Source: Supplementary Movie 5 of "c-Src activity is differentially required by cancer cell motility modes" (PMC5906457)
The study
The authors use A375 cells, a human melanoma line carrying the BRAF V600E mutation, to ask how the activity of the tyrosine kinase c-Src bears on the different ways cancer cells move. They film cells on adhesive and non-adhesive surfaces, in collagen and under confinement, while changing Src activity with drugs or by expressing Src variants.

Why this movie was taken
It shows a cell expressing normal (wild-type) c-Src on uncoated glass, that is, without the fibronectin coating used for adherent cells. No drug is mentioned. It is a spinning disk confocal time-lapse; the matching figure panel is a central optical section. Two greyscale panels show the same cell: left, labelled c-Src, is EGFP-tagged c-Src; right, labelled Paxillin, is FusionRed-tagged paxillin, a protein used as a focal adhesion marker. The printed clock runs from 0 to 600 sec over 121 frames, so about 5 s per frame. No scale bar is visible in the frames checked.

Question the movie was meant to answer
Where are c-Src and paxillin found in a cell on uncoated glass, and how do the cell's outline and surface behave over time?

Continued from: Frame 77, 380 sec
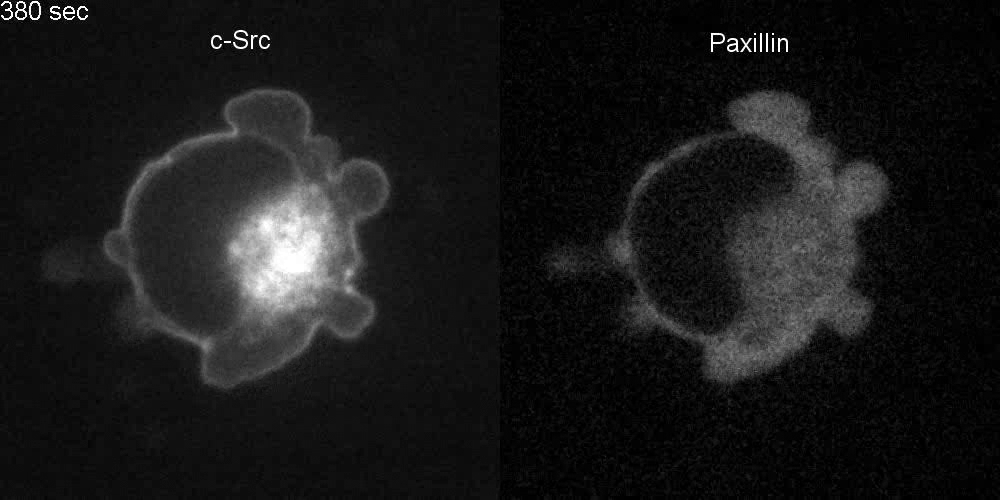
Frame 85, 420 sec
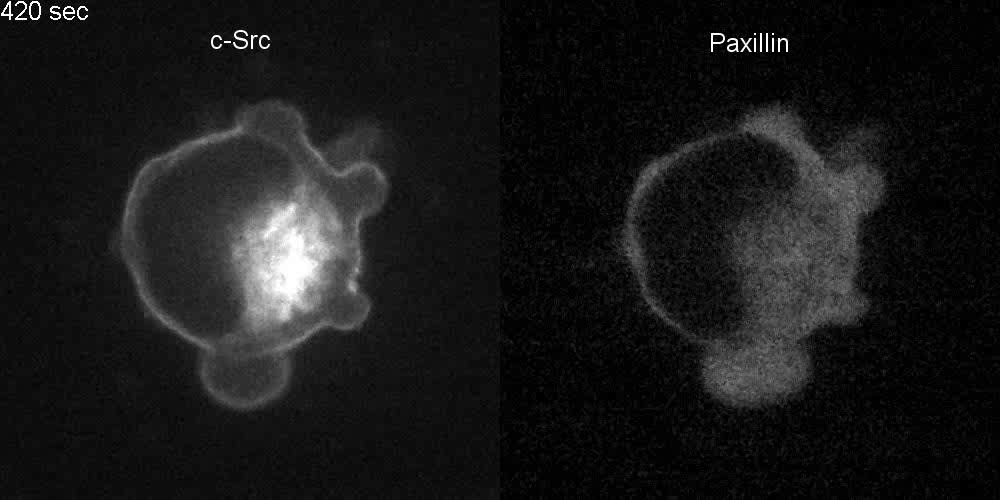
The cell closes its large bottom protrusion and then reopens the same stretch of surface, giving a clear example of slow retraction followed by rapid expansion. The protrusion flattens into the body over about 35 seconds, as expected if rebuilt actomyosin pulls it in. The contour is smooth at 415 seconds, yet a large, paxillin-filled bleb stands there at 420. This repeats the event at 270 seconds. A local weak point would explain it, perhaps where the new cortex is still thin or poorly attached, but the upper flank also reopened, at 200 and 345 seconds, so repeat use is not special to this site. The bleb is wider in paxillin than in c-Src, so it probably expanded between the two exposures, if they were taken in sequence. A c-Src line still crosses its base, as at earlier newborn blebs.

Elsewhere, the top bleb and the nuclear-side bump shrink gradually, and the bleb formed at 300 seconds merges into the flank. A hazy bulge beside it is probably an out-of-section bleb. The c-Src cluster becomes more streaked, and paxillin still forms no plaques.

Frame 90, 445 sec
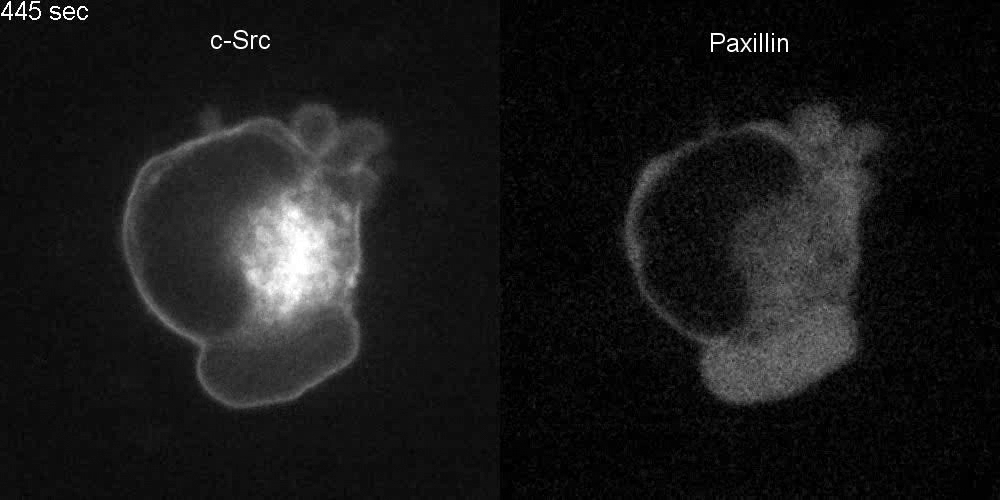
The cell widens its newborn bottom bleb by peeling membrane off the neighbouring cortex. Between 420 and 425 seconds the bleb spreads sideways until it takes in the lower flank bleb, then nearly holds its size for about 20 seconds, as if inflow were balanced by membrane tension or a rebuilding cortex. The spread continues toward the side where paxillin was already wider than c-Src, supporting expansion between exposures at 420.

The old flank bleb's c-Src outline remains inside the new protrusion at 425 to 430 and then fades with the base line. The two blebs may overlap in depth, or c-Src may be held briefly on the old cortex before it is dismantled; this section cannot separate them. Paxillin is brighter here than in the body, probably because the bleb holds cytosol with few organelles; the c-Src cluster stays outside.

Near the top, the older bleb and the upper flank bleb shrink gradually, while a c-Src-ringed, paxillin-filled bleb appears between them from 440 to 445. The hazy bulge beside it sharpens, confirming a bleb. Paxillin forms no plaques.

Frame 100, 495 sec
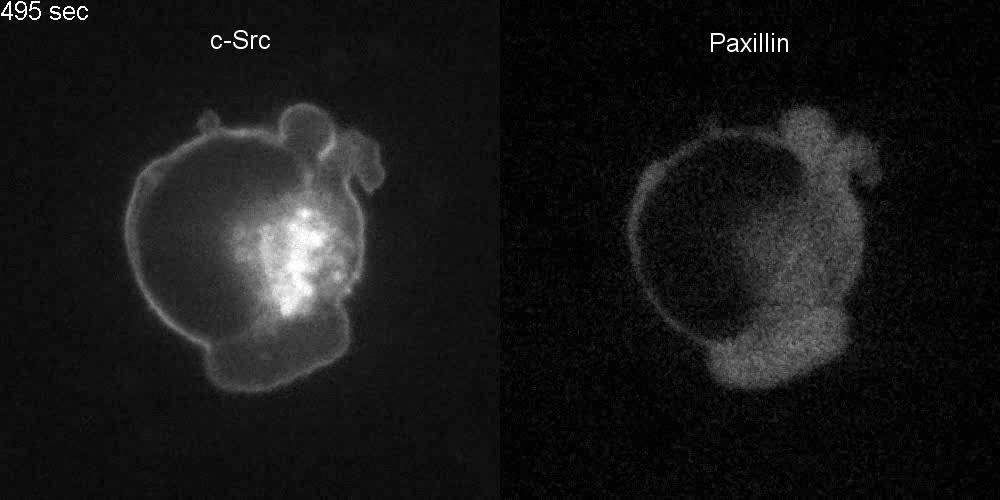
The cell is slowly pulling in its large bottom protrusion while remodelling the blebs near the top. Over 50 seconds the bottom protrusion shortens and narrows, far more slowly than it appeared at 420, as expected if actomyosin has rebuilt beneath its membrane. The upper flank bleb is gone by about 460, and the straight flank then bows outward, perhaps because returning cytoplasm fills it.

Above the nucleus, the paxillin-containing wedge left by the old top bleb thins gradually until about 470 seconds. The simplest reading is continued retraction of that bleb; some of its cytoplasm could also feed the neighbouring bleb, which expands slightly and sharpens. A bright c-Src line lies between this bleb and the next one along by 470, probably two membranes pressed together rather than local c-Src recruitment. That next bleb becomes a hooked lobe by 480, perhaps through uneven retraction or tilting into the section.

The c-Src cluster breaks into coarser clumps reaching the bottom neck but barely enters, while cytosolic paxillin fills the protrusion. Paxillin still forms no plaques.

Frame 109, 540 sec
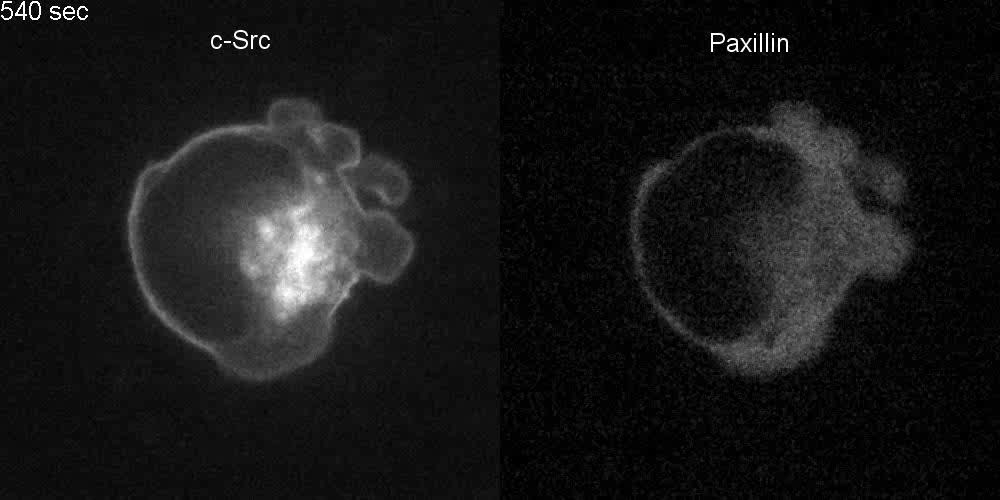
The cell swaps outlets again: cytoplasm breaks out of the mid-flank while the large bottom protrusion is slowly drawn in. At 500 seconds the new bleb is already plain in paxillin but barely visible in c-Src, the same mismatch as at 420, which supports expansion between sequential exposures. The flank that had bowed outward straightens by 520, suggesting that contraction and local outflow feed the bleb, perhaps helped by cytoplasm returning from the bottom protrusion. That protrusion sinks to a broad shoulder by 540, the gradual pace expected of a rebuilt actomyosin cortex.

The new bleb gains a crisp c-Src rim by 520 and then holds its size, so inflow is probably balanced. Its c-Src base line persists to 530 and is largely lost by 540, leaving a paxillin-filled neck; clearance of old membrane or a neck entering the section would both fit.

Near the top, the hooked lobe gives way to a rounded lobe and a curled one farther out, probably through new inflow and tilting. Paxillin still forms no plaques.

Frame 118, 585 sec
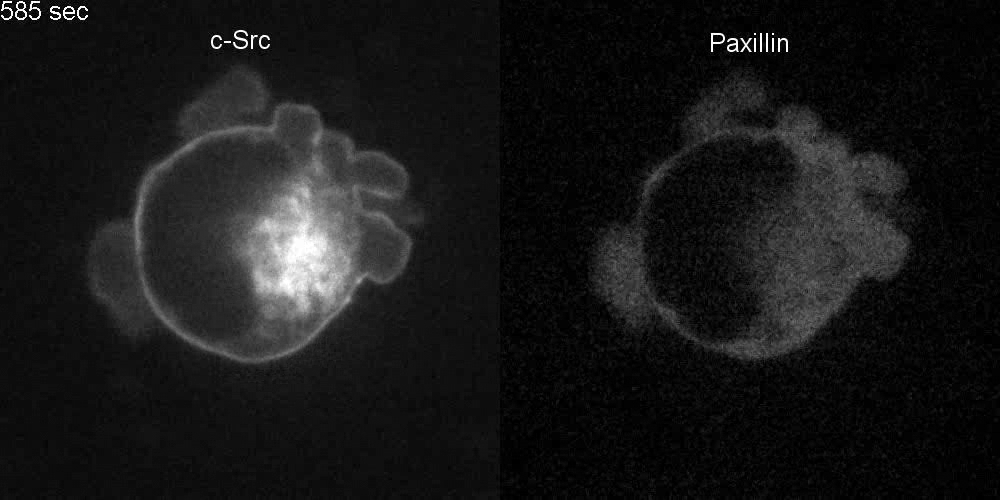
The cell finishes pulling in its large bottom protrusion and reopens on the nuclear side, so contractile pressure persists to near the end of the recording. The shoulder flattens into a smooth contour by about 570 seconds. Meanwhile a hazy bleb appears over the nucleus at 560, enlarges by 570 and then holds its size. A second, absent at 570, is already large and paxillin-filled at 580 on the flank farthest from the cytoplasm, and lengthens along the body by 585.

The paxillin rim beside this second bleb thins and the body edge draws in slightly, so local cytoplasm probably feeds it. Both newcomers lack crisp c-Src rims and the body line beneath stays unbroken, which suggests that they lie largely out of section.

The mid-flank bleb barely changes, while the curled lobe fills into a rounded finger, through inflow or tilting. The c-Src cluster spreads into a mesh, probably as endosomal membranes rearrange. Paxillin still forms no plaques.

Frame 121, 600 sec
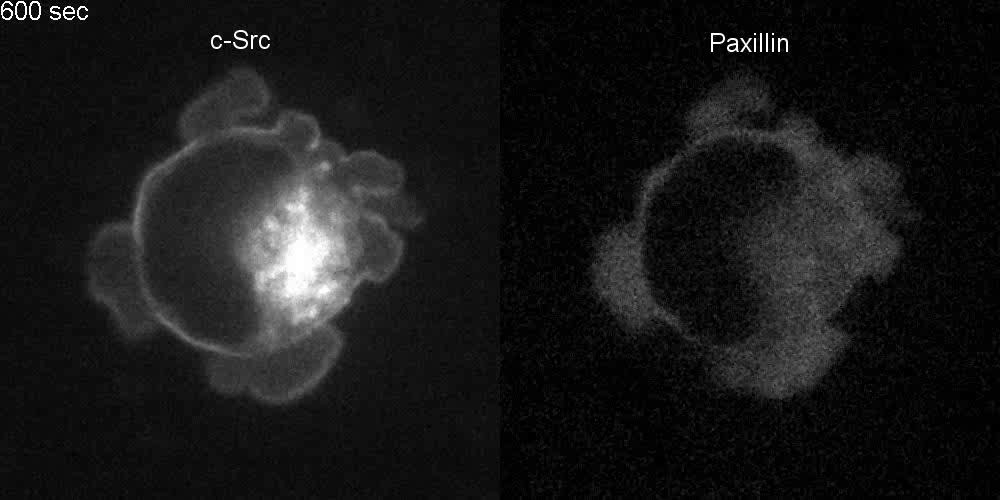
The cell breaks out yet again along the bottom stretch it had just smoothed. The contour is unbroken at 590 seconds, a small paxillin-filled bleb appears at 595, and a much larger lobe joins it by 600. The paxillin-rich rim inside thins as the first bleb appears, so local cytoplasm probably feeds it. With the openings at 100, 270 and 420 seconds, this stretch has opened roughly every 150 to 175 seconds. The upper flank did much the same at 200, 345 and 515, so the interval probably reflects how long a bleb takes to fill and be reabsorbed, rather than one defective patch of cortex.

The mid-flank bleb and its upper neighbours shrink and wrinkle, consistent with actomyosin pulling them in while pressure vents below. The two nuclear-side blebs gain sharper c-Src rims with little growth, probably by tilting into the section.

Over ten minutes the cell blebs persistently without clear net travel. c-Src stays on body and bleb membranes and in the perinuclear cluster, while paxillin remains mostly cytosolic, without peripheral plaques in this section; contacts at the glass could be missed.

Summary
This melanoma cell, on glass without fibronectin, stays rounded and blebs for ten minutes; its body centre ends within about 4% of a body radius of where it began. Contractile actomyosin, not labelled here, probably pressurises the cytoplasm. Where membrane and cortex separate, cytoplasm carrying paxillin pushes out a bleb, and a rebuilt cortex then draws it back.

The asymmetry of speed supports this. Most blebs open largely within one or two 5-second intervals (85, 140, 235, 300, 420, 500 seconds), often hold their size, then shrink over about 20 to 80 seconds; the large bleb of 420 widens at 425 and takes more than 100 seconds to be absorbed. Activity moves around the surface: the cytoplasm-rich flank from 65 seconds, the nuclear side around 140, 215 to 255 and 560 to 585, and the stretch where the nucleus borders the cytoplasm-rich side at 100, 270, 420 and 595 to 600.

Some blebs sharpen or fade by moving through the optical section, notably at 365 to 380 seconds, so not every change is growth or retraction.

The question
The movie answers it partly. Location in this section is clear: c-Src lines body and bleb membranes and fills a perinuclear cluster, probably recycling endosomes, where Src gathers in other cells (PMC5524651). Paxillin is diffuse in the cytoplasm and blebs and strongly excluded from the nucleus; c-Src is about as dim inside the blebs as over the nucleus. No peripheral paxillin plaques form (0, 140, 300, 420 and 600 seconds all show this). The same two tagged proteins in the study's fibronectin movie show bright peripheral plaques, so the tag can report adhesions, but a central section could miss contacts at the glass. Outline behaviour is also clear: a fairly stable rounded body with repeated blebbing. One cell, with tagged protein and no measure of Src activity, cannot show that c-Src drives blebbing.

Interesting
First, two sites reopen at similar intervals: the bottom stretch at 100, 270, 420 and 595 seconds and the upper flank at 200, 345 and 515. Across 22 fast openings, 12 overlap an earlier site, no more than random placement would give, so a special weak patch is not supported. The interval, about 145 to 175 seconds, probably reflects how long a bleb takes to fill and clear. Confidence is low to moderate. Longer 3D recordings with actin, myosin and ezrin markers would test it.

Second, a small paxillin spot sits near the middle of the c-Src cluster, briefly as a rod at 95 to 105 seconds and repeatedly between 240 and 390. Bright c-Src spots lack paxillin counterparts, so bleed-through is unlikely. It may be the centrosome, where phosphorylated paxillin has been found in smooth muscle cells (PMC6525254). Confidence is moderate for a real structure and low for its identity. A centrosome marker would settle it.

Third, a c-Src line often crosses a new bleb's base and later disappears, as at 420 to 430 and 500 to 540 seconds. c-Src may be held on the actin scar that blebs can leave behind (PMC5532237), but an out-of-section neck could look the same. Confidence is low. Fast volumetric imaging with membrane and actin markers would separate them.

Fourth, nearby paxillin-containing cytoplasm thins as some blebs open (295 to 300, 420, 580, 595 seconds) but not others (85, and little at 310). Pressure may drain locally instead of equalising instantly. Confidence is low, because nuclear shifts could contribute. Tracking an inert cytosolic dye and the nucleus in 3D, while ablating cortex locally, would test it.

